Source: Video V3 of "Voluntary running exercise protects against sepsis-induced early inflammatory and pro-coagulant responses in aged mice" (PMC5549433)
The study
The authors use male C57BL/6 mice aged to 22 months, some with access to running wheels for the last two months. Mice are injected intraperitoneally with fecal slurry (3.75 g/kg, septic) or saline (control), and inflammation and the microcirculation are examined about 7 h later.

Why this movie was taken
It is the septic example in a set of four (control, control + exercise, septic, septic + exercise); the caption names no exercise, so this is presumably a non-running mouse. It is an intravital view of the surface of the extensor digitorum longus (EDL) hindlimb muscle in an anaesthetised mouse, under a coverslip, epi-illuminated through a green filter; no fluorescent label is mentioned for this imaging. Single grey-scale panel. The camera was rotated so that most capillaries run horizontally, along the muscle fibres; an arteriole lies at the centre. Regions near the top and bottom edges may be out of focus. Field width 835 µm. The printed stopwatch runs from about 1 min 56.5 s to 2 min 17.0 s (about 20.5 s); about half of the 615 frames are distinct.

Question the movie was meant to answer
In which capillaries are red blood cells moving, and in which are they stationary?

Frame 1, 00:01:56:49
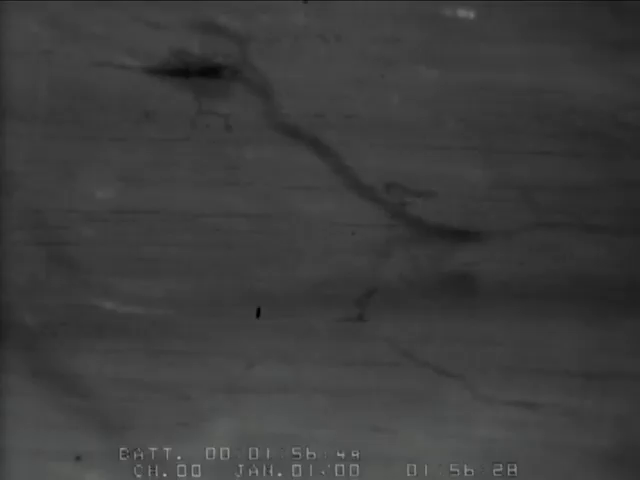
The EDL muscle is supplied here by an arteriole, about 20 µm wide, which crosses the fibres obliquely and feeds capillaries running between and along them. Haemoglobin absorbs the green light, so columns of red cells look dark against the muscle, while a capillary holding only plasma is practically invisible. Normally, red cells fold through capillaries about as narrow as themselves in single file, unloading oxygen to the adjacent fibres, and arteriolar tone sets the inflow. In other septic muscle preparations, some capillaries stop while neighbours keep flowing, which lengthens oxygen diffusion distances; stiffened red cells, activated endothelium, adherent platelets and microthrombi have all been implicated. The movie tests whether that has happened about 7 h after fecal slurry.

At this moment, the arteriole is filled with red cells and continuous, with short, hooked side branches, and a finer oblique vessel, of uncertain type, lies further down. The capillaries appear only as sparse, faint, often broken lines along the fibres, so many probably carry few red cells, although weak contrast and defocus could hide others. The dense patch beside the arteriole's upper end could be a vessel turning into depth or pooled blood. A single frame cannot separate moving from stationary cells; the test is whether the gaps and dark segments shift along each capillary.

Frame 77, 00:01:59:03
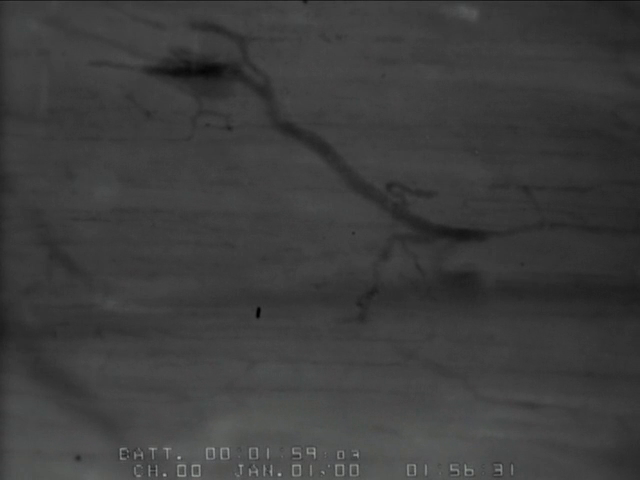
The arteriole is carrying blood, but extremely slowly. Faint density variations in its red-cell column drift from the distal bend toward the dense patch at roughly 14-18 µm/s, about 40 µm over these 2.5 s, at steady calibre. In its fine distal extension the column drifts the opposite way, away from the arteriole, at about 20 µm/s. Fresh blood therefore probably enters near the tapering end, from a vessel below the surface, and divides there. Mouse cremaster arterioles carry blood at millimetres per second [PMC4059650], so driving pressure here may be low or the outlets blocked.

No fibre-aligned capillary shows such a drift. Several hold broken columns whose dark and clear segments keep their places, which suggests stopped red cells, although fixed differences in depth would look similar.

The arteriole's branching, a tortuous branch, a finer twig and a cross-connection sharpen together at the end of the interval while the lower oblique vessel blurs. That points to refocusing rather than recruitment and weakens my earlier inference that faint capillaries carry few red cells.

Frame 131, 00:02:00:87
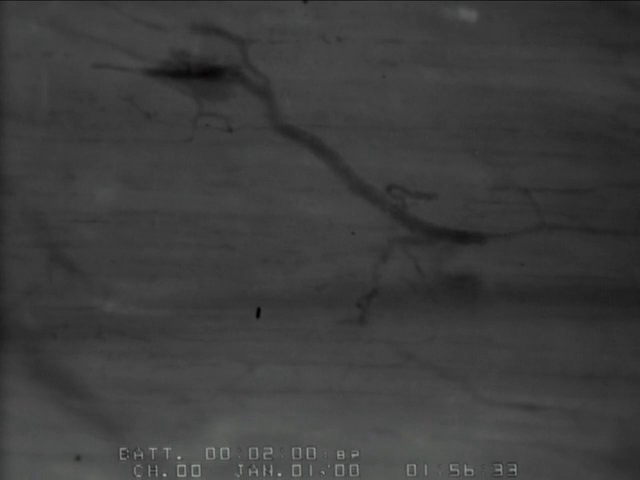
Blood keeps creeping through the arteriole, its column drifting toward the dense patch at about 15-20 µm/s over these 1.8 s, without constriction or dilation. The distal extension still carries cells outward, at roughly 20-30 µm/s. The tortuous branch is also being fed: density variations enter its first stretch from beneath the arteriole at about 7-10 µm/s and are lost where its dark beads begin. Flow therefore diverges from this vessel into smaller ones, as expected of an arteriole.

The beads and knots beyond that point do not move. They may be stalled or aggregated red cells, or bends whose filling never changes while a packed column passes. The compact dark spot at the free end of the looped branch likewise keeps its place relative to the loop, as lodged cells or a vessel turning into depth would.

The fibre-aligned capillaries show no drifting cells or gaps. A small shift of 2-3 µm is shared by vessels and muscle, so it is tissue displacement rather than blood flow. The dense patch neither spreads nor washes out.

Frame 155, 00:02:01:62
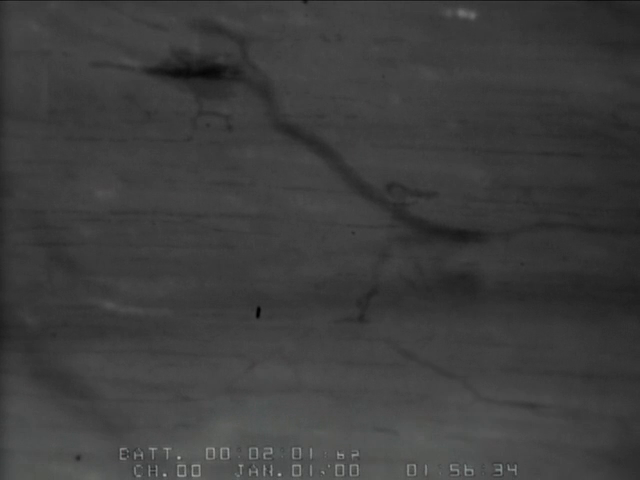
A different depth of the network is coming into view while the arteriole goes on delivering blood slowly. Its column drifts about 10 µm toward the dense patch over this 0.75 s, near 14 µm/s, with no calibre change beyond the blur. The lower oblique vessel sharpens gradually while the cross-connection and the finer twig beyond the arteriole's bend fade, the reverse of the earlier shift. Opposite changes at separate sites fit a moving focal plane better than simultaneous filling and emptying.

Several thin, broken lines along the fibres now stand out on both sides of the arteriole, so more capillaries hold red cells than the first view suggested. None shows a travelling cell or plasma gap, unlike the arteriole. They may be stopped, but 0.75 s is too short to exclude creeping flow.

The dark end of the looped branch stays in place but now looks more continuous with its descending limb. That slightly favours a vessel turning into depth over a lodged clump, though stasis remains possible.

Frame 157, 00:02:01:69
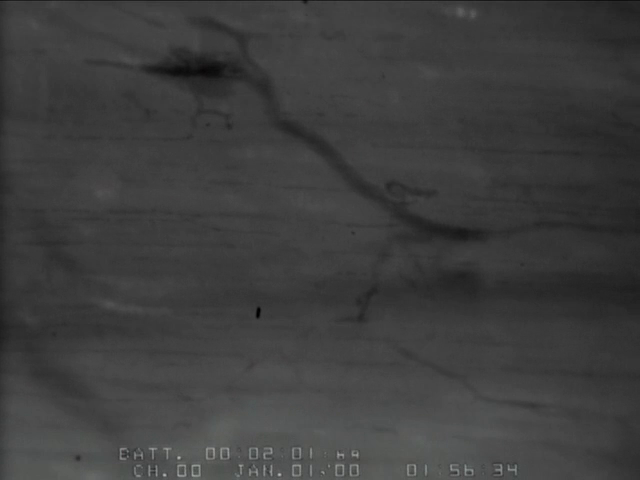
Perfusion does not visibly change over this 0.07 s, but one distribution route can be traced. The looped branch beneath the dense patch sends its other limb down into a capillary running along the fibres, which looks like a terminal branch joining an exchange vessel.

That capillary holds a broken column, probably red cells separated by plasma or by stretches out of focus. Its main break, and one in a capillary further down, keep nearly the same positions along their vessels. Stalled or very slow blood would do this, but the interval cannot prove it: even cells moving at the arteriole's own slow pace would advance only about 1 µm, less than the tissue's movement.

The muscle carries its vessels with it by about 2-3 µm, from the dense patch to the arteriole's distal bend, while the tissue around the tortuous branch and lower oblique vessel moves only about 1 µm. The muscle is therefore deforming slightly, perhaps with breathing or a small muscle movement. The arteriole's calibre and the looped branch's dark end are unchanged.

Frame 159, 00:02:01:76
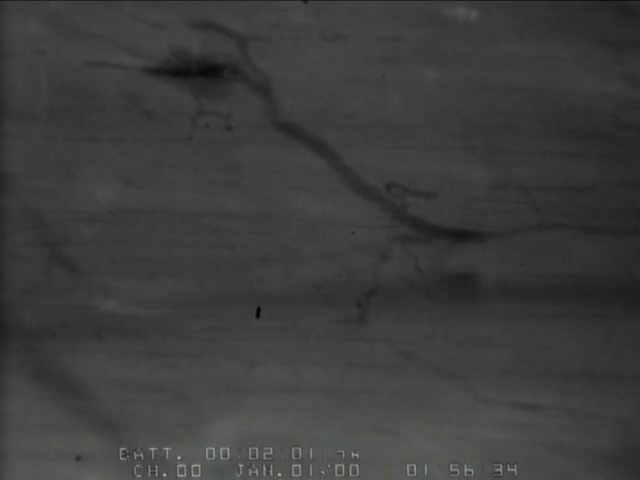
The network is again being viewed at a different depth, with no convincing change in perfusion over 0.07 s. The fine cross-connection to the arteriole's distal extension and the twig below its bend sharpen together, while the lower oblique vessel and several thin capillaries blur. Red cells would need to advance at roughly 600 µm/s or more to fill either fine vessel, each about 50 µm long, in this time. The opposite changes elsewhere fit focus better, perhaps because the muscle moved slightly toward or away from the objective.

These two fine vessels were therefore probably holding red cells while they were faint. The looped branch's feed into its capillary has faded too, so that capillary's broken column cannot be followed, and its apparent gaps are weak evidence for stasis. The loop's dark end stays in place but looks more isolated as its limb blurs, so its earlier continuity does little to separate a lodged clump from a vessel turning into depth. The arteriole remains filled at unchanged calibre.

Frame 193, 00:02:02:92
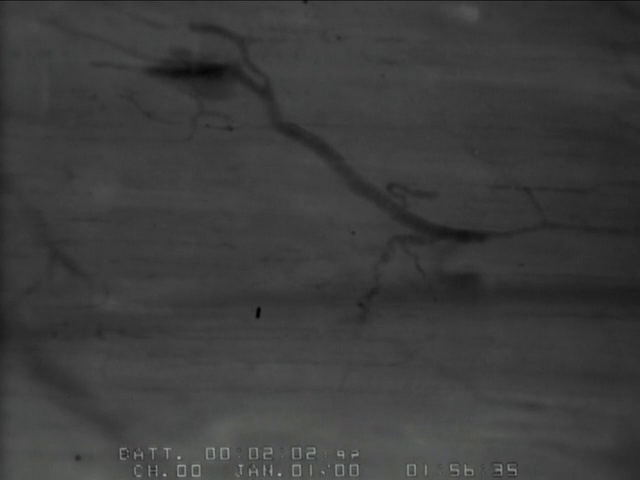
The arteriole continues to deliver blood sluggishly, its column drifting toward the dense patch at about 11 µm/s, some 13 µm over this 1.16 s, at steady calibre. The distal extension carries cells outward at about 24 µm/s, and the first stretch of the tortuous branch receives them at about 7 µm/s. Supply is therefore present but very slow, while no fibre-aligned capillary shows a travelling cell or gap.

The looped branch beneath the dense patch now appears to hairpin back into a short segment along the fibres, with two dark spots about 30 µm apart. Both hold their places within a couple of micrometres. They could be stalled red cells or small aggregates, but pigment or debris outside the vessel would also stay fixed, and the muscle moves too little here to separate these. The segment in line with the spots makes my earlier idea of a vessel simply turning into depth less likely.

A fine curved vessel joining the loop and a capillary reached by the distal cross-connection sharpen while the lower oblique vessel fades, which fits focus rather than recruitment.

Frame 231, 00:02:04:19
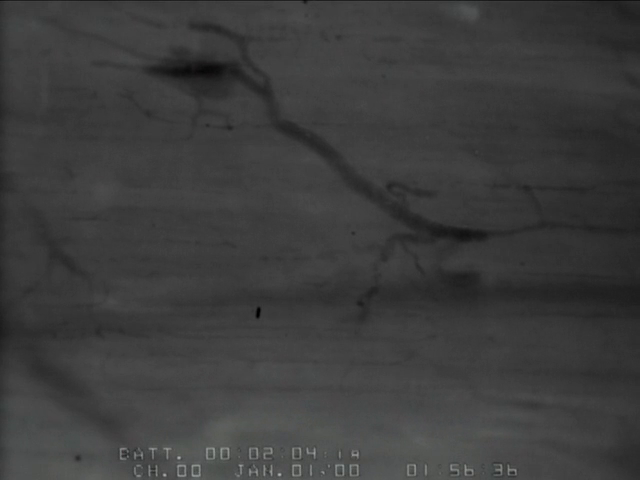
Blood still creeps through the arteriole toward the dense patch at about 11 µm/s, and away from it along the distal extension at about 25 µm/s, so slow filling continues over this 1.27 s at unchanged calibre. Cells also advance into the first stretch of the tortuous branch at about 7 µm/s. Beyond it the branch looks beaded and its dark terminal knot stays put. The beads could be stalled red-cell clusters separated by plasma, or bends at different depths through which a packed column passes unseen.

The looped branch's two dark spots hold their roughly 30 µm spacing, now for about 2.4 s. A similar small spot away from any visible vessel is just as fixed, so immobility alone cannot prove that a spot is a trapped red cell. The segment joining the two has thinned almost to nothing, which makes my hairpin reading less certain. Cells may have left it, but defocus is likelier, because the distal cross-connection fades too while the lower oblique vessel sharpens slightly.

No fibre-aligned capillary shows a moving cell or gap.

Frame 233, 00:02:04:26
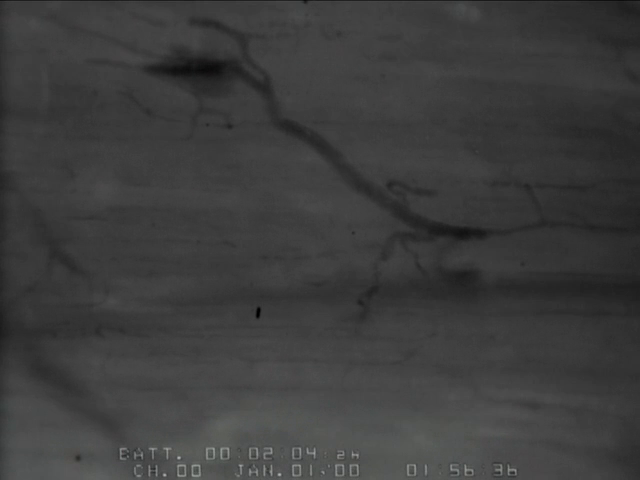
Perfusion does not visibly change over this 0.07 s, but another probable branch of the arteriole emerges. A faint curved vessel now seems to link the arteriole's distal bend with the diffuse dark patch just below it. That makes this patch more likely a blood-filled vessel turning into depth than leaked blood. Because the two slow streams part near this end of the arteriole, the link could be where blood arrives, though I cannot see flow in it.

The muscle shifts by about 2-3 µm, and this tests the looped branch's two dark spots. The one at the loop's end moves about 2 µm with the tissue, so it probably belongs to the muscle or vessel, as lodged red cells or a turn into depth. The inner one stays behind, like an isolated spot elsewhere, and is therefore probably debris on the coverslip or optics. I treated both too readily as stalled red cells. The arteriole keeps its calibre.

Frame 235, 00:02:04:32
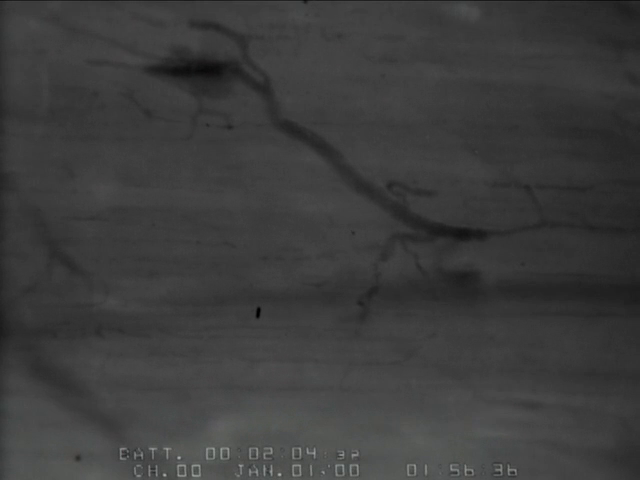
The capillary bed shows no convincing change in perfusion over this 0.06 s. At the slow pace seen in the arteriole, cells would advance only about 1 µm, so this interval can neither reveal such flow nor establish stasis. The cross-connection, the thin capillary below the tortuous branch and a fibre-aligned vessel near the lower edge all fade slightly together. Slight defocus explains this better than red cells leaving three separate vessels at once.

The faint curved link from the arteriole's distal bend to the diffuse patch persists, modestly supporting a vessel turning into depth. The patch does not spread, so nothing suggests fresh leakage.

The muscle relaxes back by about 1 µm, and the spot at the looped branch's end returns with it. That again fits an object lying in the tissue, perhaps trapped red cells, although so small a shift adds little. A thin dark segment again seems to meet this spot. The arteriole remains filled at unchanged calibre.

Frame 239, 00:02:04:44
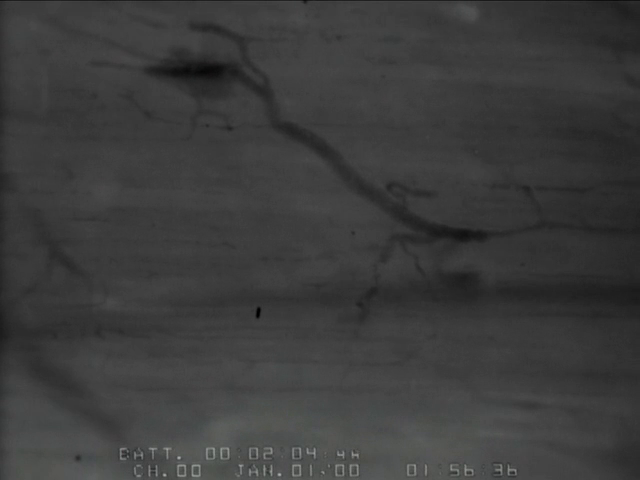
The capillary network shows no convincing change in perfusion over this 0.12 s, but fading and darkening now occur in different capillaries. The thin curved capillary below the tortuous branch continues to fade along its whole visible length, while a fibre-aligned vessel near the lower edge, which had faded with it before, becomes darker again. No red-cell column or plasma gap advances through either one, so a small change in depth or tilt of the muscle is likelier than one emptying and the other filling.

The tortuous branch keeps the same beads and terminal knot. Blood entering this branch advances at only about 7-10 µm/s, which is about 1 µm in this time, so their constancy cannot separate stalled cells, slowly moving cells and fixed bends. The arteriole moves only about 1-2 µm with the muscle and keeps its calibre, with no visible change in tone.

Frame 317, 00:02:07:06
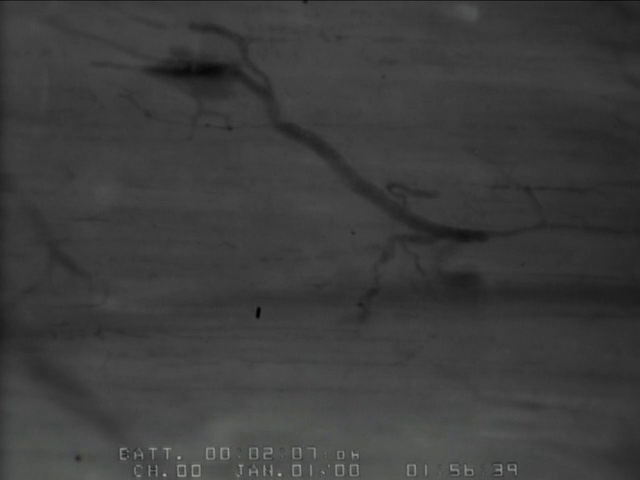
The arteriole's blood column can be followed clearly over these 2.6 s, and it creeps. Density variations drift toward the dense patch at about 10-14 µm/s for most of the interval, some 30 µm in all, and run on into the limb that meets the patch. That supports the patch being a vessel turning into depth. In the opposite direction, cells move along the distal extension and into the cross-connection at about 25-35 µm/s. No fibre-aligned capillary shows any comparable movement.

The tortuous branch is where moving and motionless blood can be compared directly. Cells enter its first 80 µm at about 8-10 µm/s and seem to slow toward the first dark bead, while the beads and terminal knot beyond keep their order and spacing. This is the best, still unproven, case for stalled red cells. A packed column passing through fixed bends would look the same.

The curved capillary below it becomes traceable again without an advancing front, so a small depth change is likelier than reperfusion. The arteriole keeps its calibre, with no change in tone.

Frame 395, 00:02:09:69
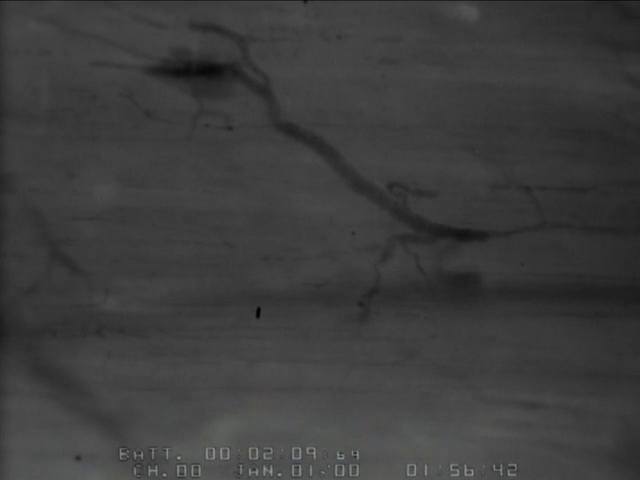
Flow through the arteriole persists and is a little faster, its column drifting about 18-20 µm/s toward the dense patch, roughly 50 µm over these 2.6 s. The limb joining the patch carries it on at about 20-25 µm/s, so blood is disappearing into the patch, which again favours a vessel diving into the muscle over pooled blood. The distal extension and cross-connection carry cells the other way at about 25-35 µm/s. Calibre does not change, so faster drift need not mean altered tone.

Cells go on entering the tortuous branch at about 10 µm/s, yet the beads and knot beyond keep their places, now for about 5 s in all. Stalled cells or fixed bends remain possible.

The fibre-aligned capillaries show no travelling cell or gap. The curved capillary below the tortuous branch becomes slightly fainter but stays traceable along its course, while the fine twig below the arteriole's bend can be followed a little further. A small depth or tilt change would explain both, so I see no capillary emptying or filling. The diffuse patch does not spread.

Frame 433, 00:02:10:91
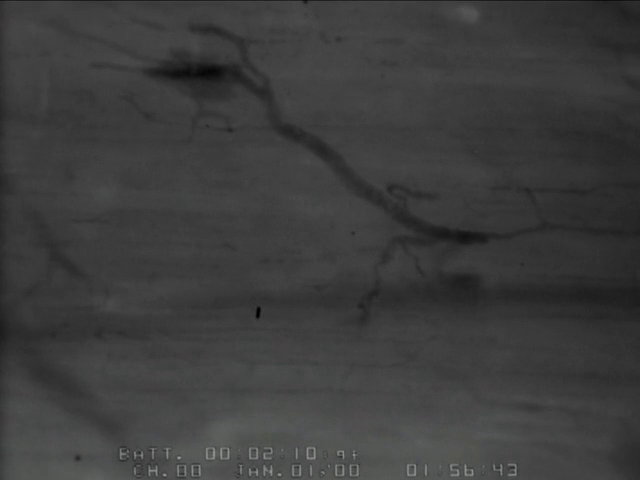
Blood continues to creep through the arteriole toward the dense patch at about 16 µm/s, roughly 20 µm over this 1.2 s, at steady calibre. Its first branch point behaves as before: cells enter the tortuous branch at about 11 µm/s, while its beads and knot hold their places, now for about 6.5 s, still compatible with stalled cells or fixed bends. The fibre-aligned capillaries show no such drift, so supply vessels move blood while the exchange vessels in view do not visibly do so.

The fine twig below the arteriole's bend loses its faint distal extension and a short segment beside the tortuous branch fades, while the rising end of the curved capillary below stays faintly traceable. No red-cell front or trailing edge travels along any of them, so a slight focus change is likelier than filling or emptying.

The muscle and vessels move down about 2-3 µm. Of the looped branch's two dark spots, the one at its end moves with them while the other stays put, which favours the end spot lying in the tissue, possibly as lodged red cells, and the other being debris.

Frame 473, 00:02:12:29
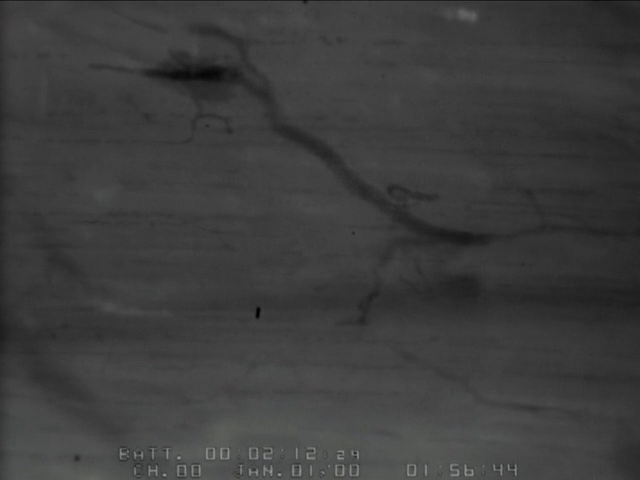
The terminal network is revealing more of its connections as the depth of view changes, while the arteriole goes on moving blood slowly. Its column drifts toward the dense patch at about 16-20 µm/s, some 25 µm in 1.4 s. The looped branch again joins a fibre-aligned capillary, seen as a faint, broken column. Below the tortuous branch, an oblique vessel about 130 µm long becomes traceable into the fibre-aligned vessel near the lower edge. Filling it in this time would take cells at about 90 µm/s, several times the speed seen anywhere here, and no front advances. It emerges as the fine twig, the capillary above the cross-connection and the arteriole's edges blur, so focus explains it.

The sharper loop encloses one of the dark spots without touching it, so that spot is probably debris or extravascular. The other still sits at the loop's end, where stalled cells or a turn into depth remain possible.

The tortuous branch's terminal knot partly resolves into a short foot along the fibres. This weakens my case for stalled clusters and favours a bend there. The arteriole keeps its calibre.

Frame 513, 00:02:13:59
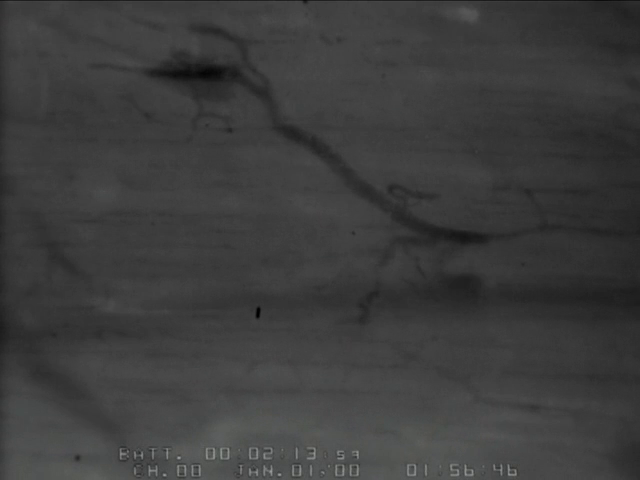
The capillaries now give a clearer test, because the view has returned to the depth seen near the start and again about 5 s in. The looped branch's capillary shows the same sequence of dark and clear segments as about 12 s ago, displaced by at most 2-3 µm, and other fibre-aligned capillaries and the lower oblique vessel repeat theirs without measurable shift. None shows a travelling cell. Over this 1.3 s the arteriole's column still drifts about 17-20 µm/s toward the dense patch. Most visible capillaries are therefore probably stopped while supply continues slowly, although fixed depth differences could also produce steady segments.

The lower oblique vessel's visibility follows focus rather than filling. It darkened over roughly the first second while the cross-connection and twig blurred; in the last quarter second this reversed. Emptying about 130 µm in that time would need roughly 500 µm/s.

The tortuous branch's short foot was clearest while the oblique vessel was sharp; now separate beads return. It probably bends into a fibre-aligned capillary, though its cells could still be stationary. The arteriole shows no clear calibre change and the diffuse patch does not spread.

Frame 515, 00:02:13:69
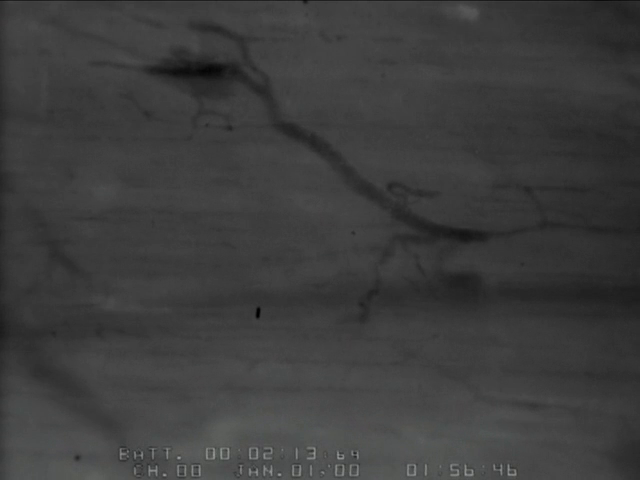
The muscle is moving as a whole, with no visible change in perfusion. The dense patch, looped branch, arteriole and tortuous branch all shift together by about 2.5-3 µm in 0.1 s, perhaps with a breath or a small muscle movement. In this time the arteriole's slow column would advance only about 2 µm, so flow cannot be judged over this step.

That movement helps test the looped branch's two spots. The inner one stays put, as does an isolated spot beside the arteriole, which supports debris outside the tissue. The spot at the loop's end moves about 2.6 µm with the muscle, so it probably belongs to the tissue, as lodged red cells or a turn into depth.

Several thin fibre-aligned capillaries near the arteriole's patch end become slightly clearer while the curved capillary and oblique vessel below the tortuous branch fade. Focus explains this better than redistribution of blood. The arteriole keeps its calibre.

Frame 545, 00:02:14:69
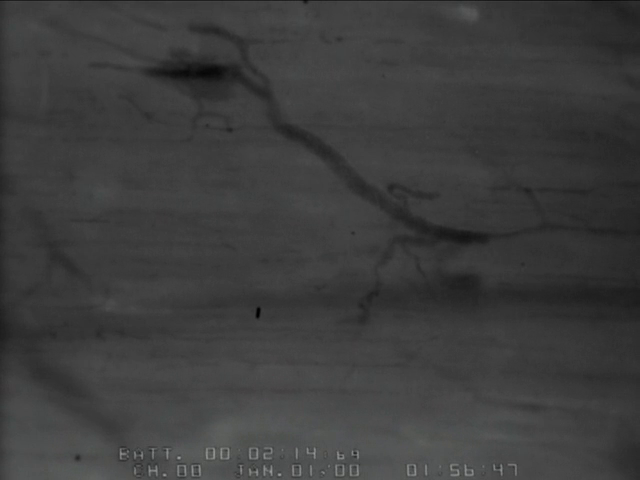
Slow delivery continues over this second: the arteriole's column drifts toward the dense patch at about 19-20 µm/s and outward along the distal extension at about 28 µm/s, with no calibre change. Cells enter the tortuous branch at roughly 6-10 µm/s. None of the fibre-aligned capillaries shows a moving cell or gap.

More of the looped branch beneath the dense patch comes into view. Its descending limb can again be traced into a fibre-aligned capillary, and a thin wavy vessel beside it and the twig below the arteriole's bend also sharpen. Meanwhile, the curved link to the diffuse patch and the curved capillary below the tortuous branch fade. No red-cell front crosses any of them, so focus is likelier than recruitment in some and emptying in others.

The tortuous branch keeps its beads in order, now for about 10 s in all, and its short foot along the fibres is faintly visible again. That supports the branch turning into a capillary rather than ending in a clump, but its cells could be stationary or passing as a packed column. The loop's end spot again shifts with the tissue while the inner spot stays put.

